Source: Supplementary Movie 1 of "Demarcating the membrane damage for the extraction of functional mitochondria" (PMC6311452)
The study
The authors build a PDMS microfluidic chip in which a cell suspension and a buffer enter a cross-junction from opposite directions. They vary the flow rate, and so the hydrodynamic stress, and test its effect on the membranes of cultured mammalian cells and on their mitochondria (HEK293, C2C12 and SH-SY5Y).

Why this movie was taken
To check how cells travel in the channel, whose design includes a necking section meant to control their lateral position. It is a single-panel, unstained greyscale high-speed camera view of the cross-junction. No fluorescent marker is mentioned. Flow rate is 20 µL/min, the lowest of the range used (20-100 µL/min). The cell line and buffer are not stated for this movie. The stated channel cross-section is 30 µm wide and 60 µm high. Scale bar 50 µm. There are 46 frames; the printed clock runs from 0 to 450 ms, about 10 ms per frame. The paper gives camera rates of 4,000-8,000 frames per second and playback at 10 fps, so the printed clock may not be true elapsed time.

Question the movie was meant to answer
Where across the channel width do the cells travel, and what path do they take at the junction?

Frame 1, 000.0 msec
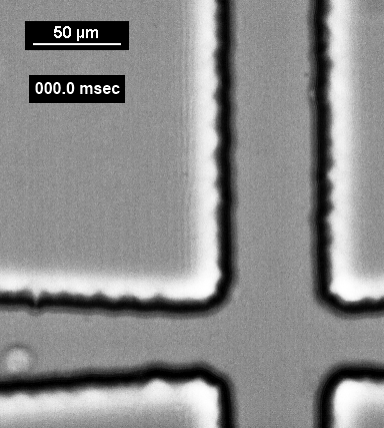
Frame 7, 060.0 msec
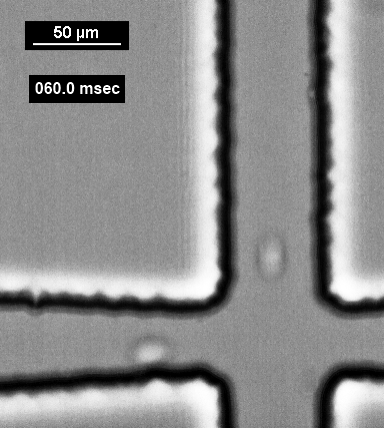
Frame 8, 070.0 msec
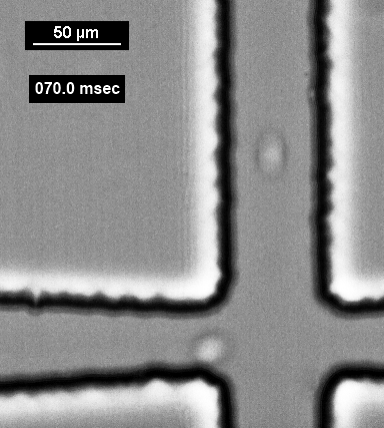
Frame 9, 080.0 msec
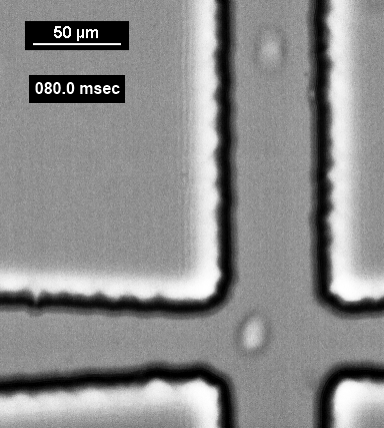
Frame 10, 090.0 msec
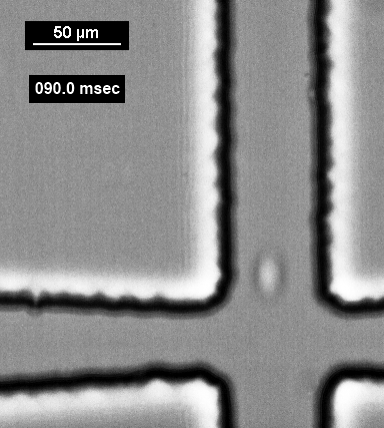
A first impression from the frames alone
Flow balance suggests that one outlet drains about both inflows, so the cross may act like a T-junction. Seen: all eight bodies and a speck from the other inlet wall use one outlet. Cells move at about 31-36 µm per frame in the neck but about 54-60 µm in the visibly wider outlet. Inference: assuming the same depth, width times speed makes the outlet flow roughly twice the cell inflow or more; equal inflows with a balanced split would give about one. Bodies from nearest the far inlet wall also end near the outlet midline, where two equal inflows would meet if the opposite arm carried almost nothing. These two independent clues agree. Cells would then miss a central stagnation point and meet a weaker or differently placed stretch than a symmetric cross predicts, which matters for relating flow rate to membrane damage. Stronger buffer inflow is an alternative.

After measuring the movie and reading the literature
The four-way junction worked like a three-way one
In the only movie of a chip meant to split two head-on streams evenly, all eight visible bodies leave by one side, and their paths and speeds fit most, probably nearly all, of the liquid leaving that way, so they miss the intended central stretching point.

The chip is meant to drive a cell stream and a buffer stream head-on so that they split equally into two side arms and stretch each cell around a still point. The published simulation is symmetric, with slower flow in the side arms than in the inlets. The movie shows otherwise.

What could not be tested comes first. There is one movie, no tracer in the lower or buffer arm, and only a short piece of the lower arm in view. Its flow is inferred, and the cause of any imbalance is unknown.

Seen: eight of eight bodies leave by the upper arm, none by the lower. The six well-contrasted ones move at 46-56 px per frame in the inlet and 94-106 in an outlet that is wider. They enter in the lower half of the inlet, away from the arm they use, and finish at or left of the outlet midline.

Inferred: I solved viscous flow in the measured outline with free arm flows. An even split sends eight of eight bodies down, whatever wall position or depth drag I tried. So does a buffer stream three or five times stronger with both arms equal, which removes the first reader's alternative in its simple form. Path errors are 25.7 px for an even split, 13.1 with half the cell inflow leaking down, 6.9 with a quarter and 3.1 with none.

Against a tidy answer: speed gives an outlet flow 2.3 times the cell inflow, lateral position only 1.7. Inlet-only predictions lag the bodies by up to two thirds of a frame, and a near-wall speck moves at half the modelled speed. Direction alone cannot exclude a quarter leaking down. A mild leak with stronger buffer fits nearly as well, and all six single-body fits lean slightly towards back-flow from the lower arm. 'Most, probably nearly all' is therefore as far as I go. A blob flickers at the lower corner throughout, but nothing shows that it blocks the arm.

The proposed consequence holds in part. Bodies miss a central still point. In the model, off-axis cells are nevertheless stretched more than in an even cross at the same entry; only near-centre cells are stretched less.

The paper does not mention imbalance and cites this movie for central focusing; its branches rejoin before collection, so pooled samples would hide it. Figs 2 and 6 are bar charts; Fig. S5 could not be displayed. Moving the stagnation point by outlet resistance is known and used on purpose (PMC8000871). This is an unreported instance of it, in one recording.

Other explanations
1. Even split with 8 of 8 up by chance or selection: excluded in the model (<2%); 8 of 8 would go down in all five model variants.
2. Stronger buffer with both outlets equal: excluded (<2%); 8 of 8 go down at buffer/cell 3 and 5 in all five variants.
3. Stronger buffer plus a partial leak below: about 10%, not excluded. Buffer 1.5 with lower arm 0.5 gives 7-8 of 8 up but RMS 5.4 px; outlet 2.25, buffer 1.5, lower arm 0.25 gives 3.3 px, almost as good as the best.
4. Some inflow from the lower arm: about 15%, not excluded. Single-body fits are slightly negative in 6 of 6; lower arm -0.25 gives RMS 3.0 px against 3.1 at zero. Fig. 1a shows the branches rejoining, so it is possible in principle.
5. Inertia or flow instability: <5%. Re of about 5-10 (my estimate) is below the roughly 40 quoted in PMC9182659; not simulated.
6. Tracking or scaling artefact: excluded; centroids repeat across bodies and only ratios are used.

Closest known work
Nearest: PMC8000871 (opened in passages). A valve changes the resistance of one outlet of a cross-junction and so relocates the stagnation point. Same physics; there deliberate and on droplets. What is left as new is only that this cell-disruption device appears to have run this way, strongly, without report.
PMC9182659 (opened in passages): symmetric Newtonian baseline, each outlet half marked and half unmarked fluid; asymmetry there comes from viscoelastic fluid.
PMC10372015 (opened in passages): simulated particle in a cross-slot; names the outlet-flow ratio as a control parameter, fixed at 1; Re 120.
PMC11051830 (opened in passages): stagnation-point capture chip; the passages read do not report this fault.
PMC6445007 (opened in passages): hydrodynamic stretching of cells; the passages read do not discuss outlet imbalance.

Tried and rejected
Tracers in idle arms: right arm matches the PDMS control; lower-arm hits (up to 6.4) cluster mostly at the corner blob, so no direct flow reading. A faint lower-wall speck (frames 23-28) that could have tested the dividing streamline is lost before the junction. Absolute flow is not recoverable: frame rate unstated, and the printed 10 ms per frame would imply a flow tens of times below 20 µL/min (inference).
Faint body E enters near the centre and its outlet position fits a partial leak about as well as none, so it does not discriminate; it also moves 10-25% faster than predicted.
'Weaker stretch' is not generally supported. Modelled peak streamwise stretching for off-axis entry is 0.92-1.04 per frame in the T case against 0.25-0.49 in an even cross at the same entries. For near-centre entry it is weaker: 0.73 against 0.92, accumulated 0.49 against 1.34.

